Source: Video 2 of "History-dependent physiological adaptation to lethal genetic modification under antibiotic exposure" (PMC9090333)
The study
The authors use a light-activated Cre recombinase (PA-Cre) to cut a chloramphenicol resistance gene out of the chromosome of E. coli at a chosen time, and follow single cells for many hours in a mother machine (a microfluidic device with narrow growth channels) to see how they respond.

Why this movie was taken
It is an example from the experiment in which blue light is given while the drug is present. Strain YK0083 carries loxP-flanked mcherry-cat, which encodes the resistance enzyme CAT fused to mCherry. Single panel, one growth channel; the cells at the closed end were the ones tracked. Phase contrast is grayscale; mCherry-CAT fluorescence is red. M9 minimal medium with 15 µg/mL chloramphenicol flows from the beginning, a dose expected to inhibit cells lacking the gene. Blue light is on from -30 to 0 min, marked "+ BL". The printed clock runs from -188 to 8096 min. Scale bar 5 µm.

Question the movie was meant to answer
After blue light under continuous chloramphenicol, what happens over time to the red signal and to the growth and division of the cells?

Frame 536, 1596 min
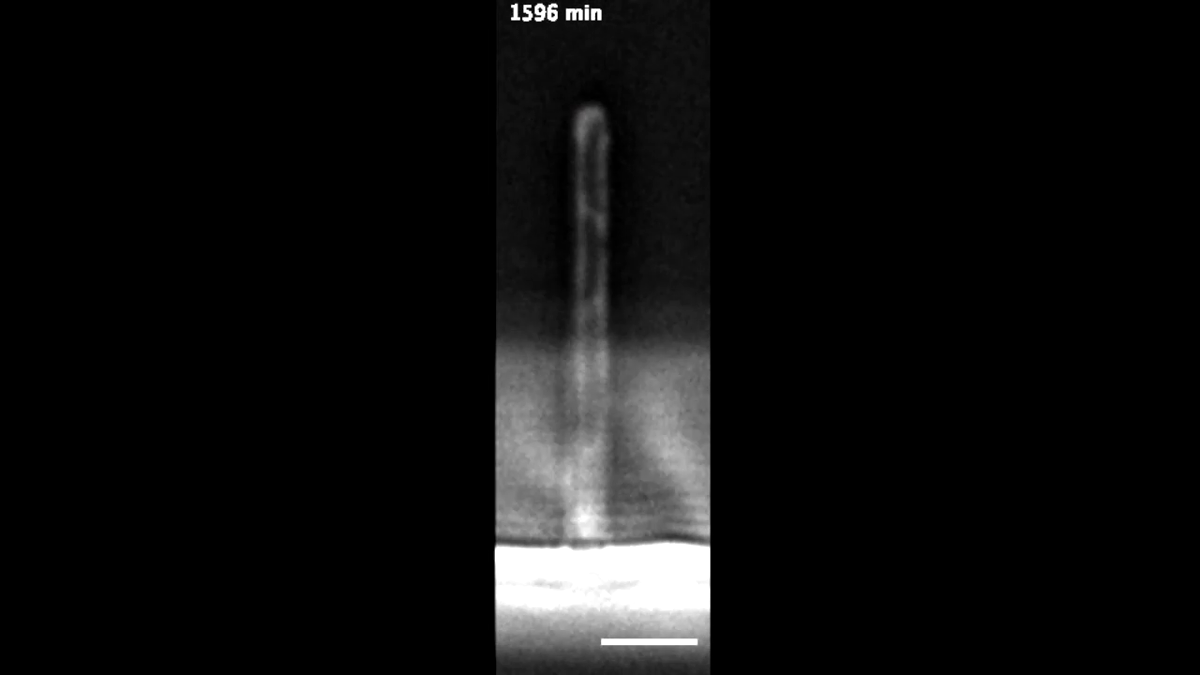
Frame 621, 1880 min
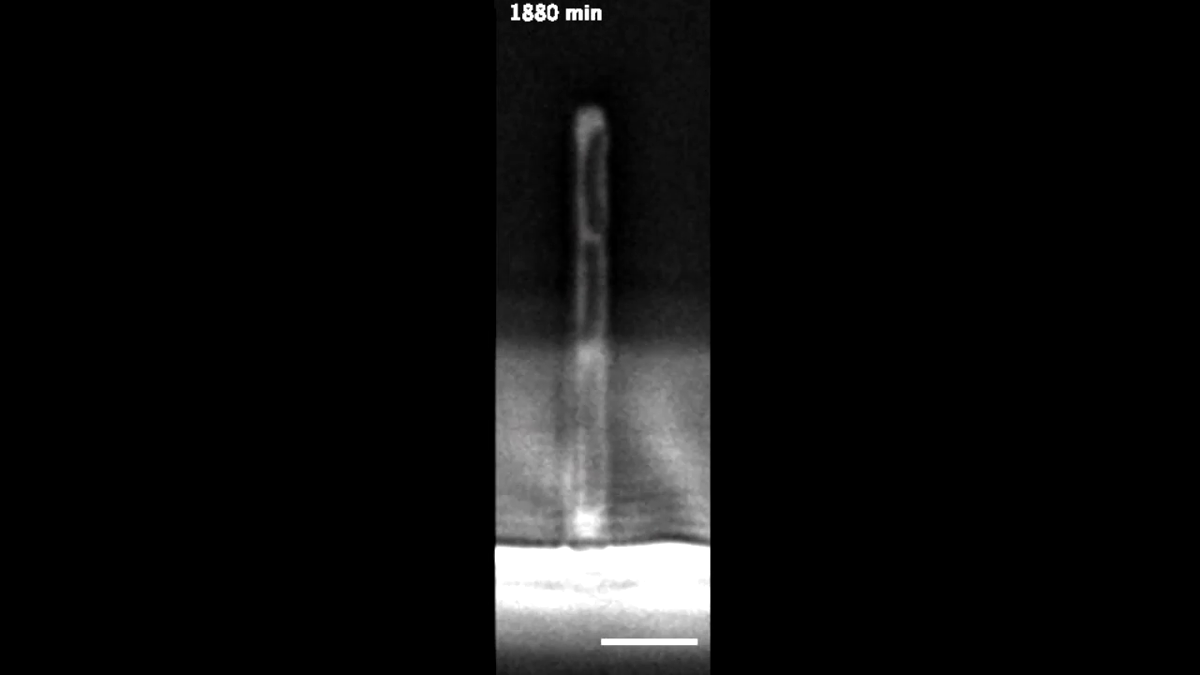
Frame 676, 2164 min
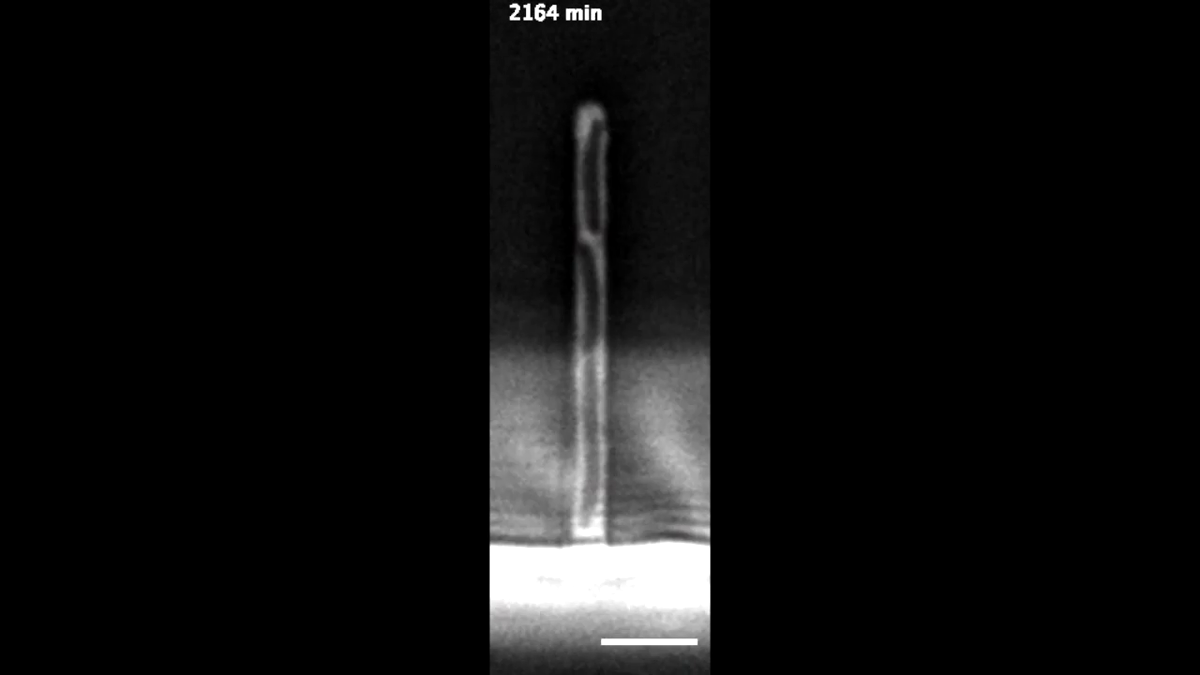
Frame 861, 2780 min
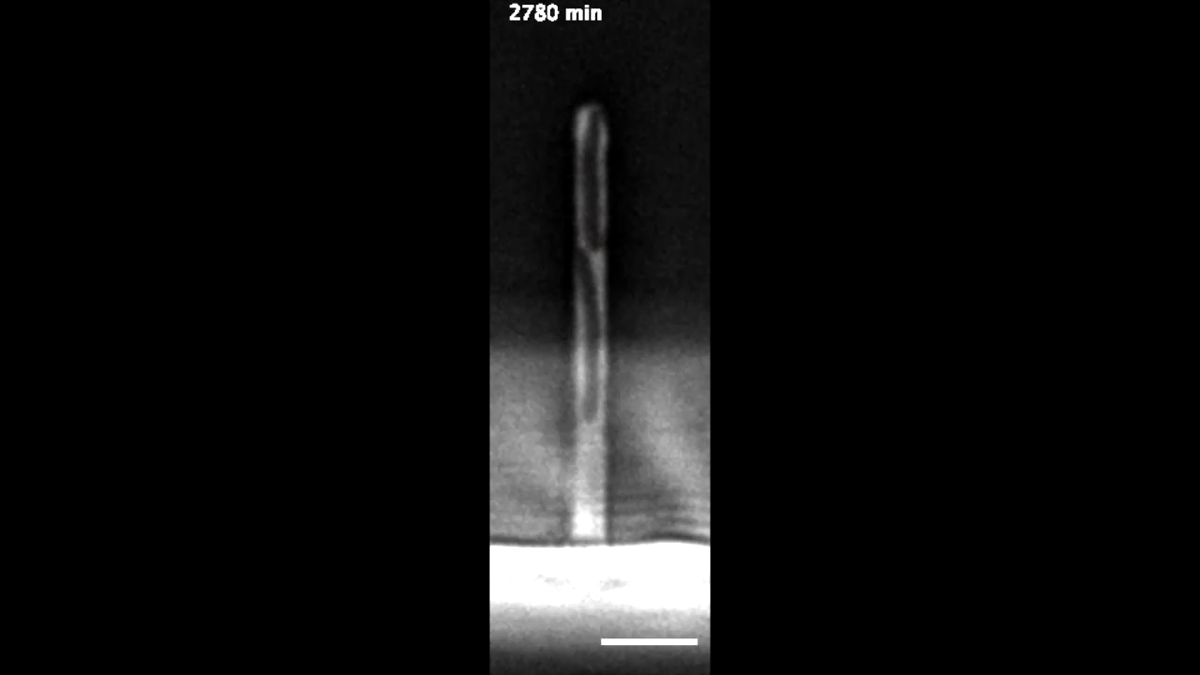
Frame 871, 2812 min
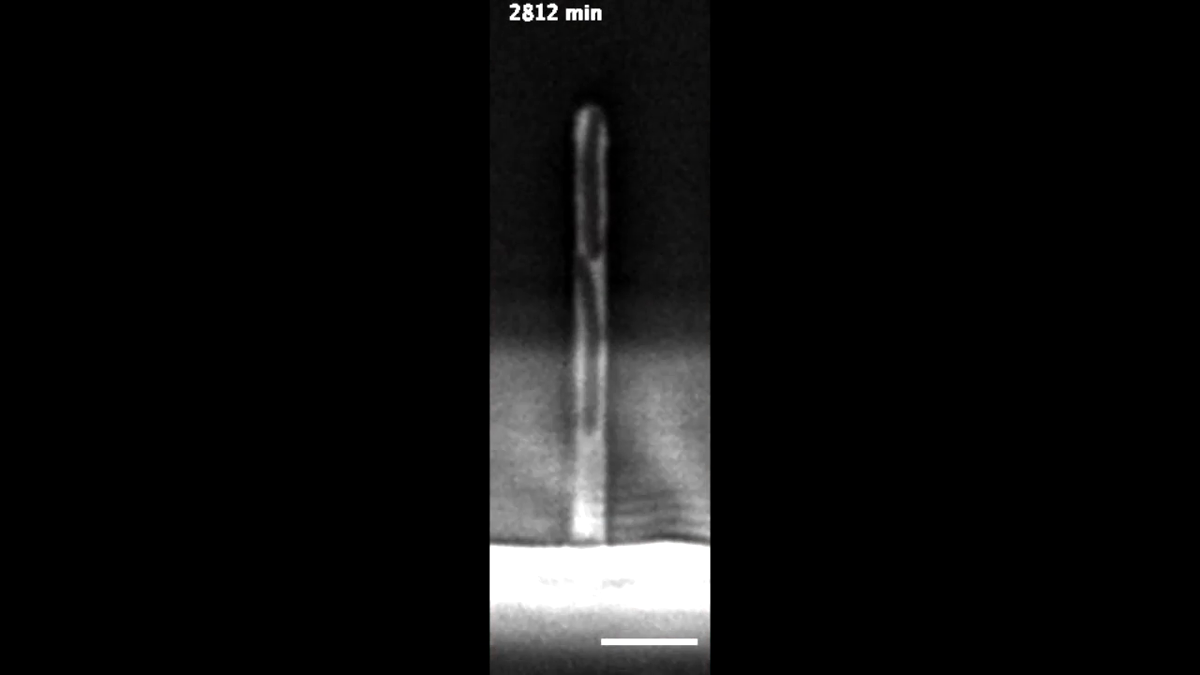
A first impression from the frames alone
Sustained regrowth begins right after the only large gap in the recording. Frame numbers and clock give about 3.3 min per frame in every other labelled interval, but about 5.2 min per frame between 1880 and 2164 min. This leaves roughly 100 extra minutes, which fits the skip from 2044 to 2164 min. The image is sharper afterwards, and the second rod's outer pole starts a sustained advance from about 2164-2244 min after hours of near-arrest. The interruption may have been a refocus, a medium change or a pause in flow. A short fall in drug, fresh nutrients or a temperature change could have released the cells, so adaptation may not be the only trigger. It may be coincidence, but it falls at the key transition.

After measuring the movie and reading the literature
One neighbour cell sped up around recording gap
The recording skips two hours and returns in better focus, and one of the two measurable cells in the channel then lengthens about twice as fast, but the other, the tracked end cell, slowed instead, so the movie does not show that the skip released the channel from the drug.

The test that would decide this could not be run: recovery times in the other channels, the acquisition log and an uninterrupted repeat were not available. What follows rests on two cells in one channel.

The first reader noticed one large hole in this five-day recording, with growth seeming to pick up after it. If the interruption had let the drug fall, recovery here would not be adaptation alone.

The hole is real. The printed clock advances by 16 or 20 minutes between kept frames except once, from 2044 to 2164 minutes. Focus had drifted for much of the first day and a half; afterwards the image is about three times sharper and the field has moved slightly. A pause to refocus is the simplest reading, but it is inferred. Methods mention a faster flow for half an hour once or twice a day and no pause in what I read.

The growth claim holds for one of two cells. The second cell lengthens at 0.022 per hour before the gap and 0.045 after it, with a breakpoint at 2180 minutes, roughly 2020-2220 acceptable. It was slow before rather than stopped, although just before the gap its rate is uncertain. Matching the blur removes 2-4 pixels of the jump in length; the faster rate itself lasts eight hours in sharp images.

The tracked cell at the closed end does the opposite: 0.024 per hour before, 0.003-0.007 after. Its long elongation appears only around 2700-2800 minutes. Less drug or fresh medium should favour both neighbours, so opposite changes argue against a channel-wide release.

The paper's figures fit this. Fig. 3G, apparently this lineage, rises from about 24 hours, is steepest before the gap and then flattens, though it keeps rising to about 39 hours where my lengths are nearly flat. Median elongation rates show no visible step at 34-36 hours, but may pool runs. Video 4 refocuses twice without a clock gap and without regrowth; that strain never recovered, so it is a weak control.

Against my reading, both cells change slope near the gap. This may be chance, or the interruption may have disturbed them; the outermost rod slid out soon after.

Verdict: a real gap, one of two cells faster around it, no support for the gap as trigger. Restored growth under the drug is the paper's own result.

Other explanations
1) The interruption (flow pause, less drug, fresh medium, temperature) released the channel: ~8%. For: rod 2 breakpoint 2020-2220 min. Against: the mother slowed; no visible step in the medians. Flow and drug were not measured.
2) A disturbance at the gap changed the two cells oppositely (movement, rod tilt, access to medium; the outermost rod slid out from ~2210 and left by ~2410 min): ~12%. For: both slopes change there. Against: no mechanism shown, one channel.
3) Rod 2's speed-up is a focus or pole-position artefact: ~5%. For: focus degraded before the gap and the pole sat on the background brightness step. Against: blur costs ~2-4 px, junction speed survives blur, and the faster rate holds ~8 h in sharp frames.
4) Routine flush (5 mL/h for 30 min, once or twice daily): possible but recurs through the run; flush times unknown, counted within 1 and 2.

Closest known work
PMC9090333 (source, the only paper opened): same movie; reports slow restoration of growth and mixed fates. Left over: the undiscussed clock gap and the opposite slope changes of two neighbours, unexplained and from one channel. Search results only, not opened: PMC10953537 (interchangeable fast and slow growth states in chloramphenicol-treated resistant E. coli; there the cells are resistant), PMC9028424 and PMC5943362 (focus stability in long time-lapse).

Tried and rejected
Channel-wide release: disfavoured, not excluded, because 1 of 2 cells slowed. Pure blur: simulated, too small. Pole pinned at the background step: blurred junction speed unchanged at a later crossing, an imperfect test because it follows a junction, not the blurred pole. Mother tracker fails after ~2680 min, unused. Rod 2 before ~1480 min unreliable, unused. Clock reading for Videos 5 and 6 poor, and the second reading of Video 4 was worse than the first. Four literature searches gave nothing on this gap or an equivalent.

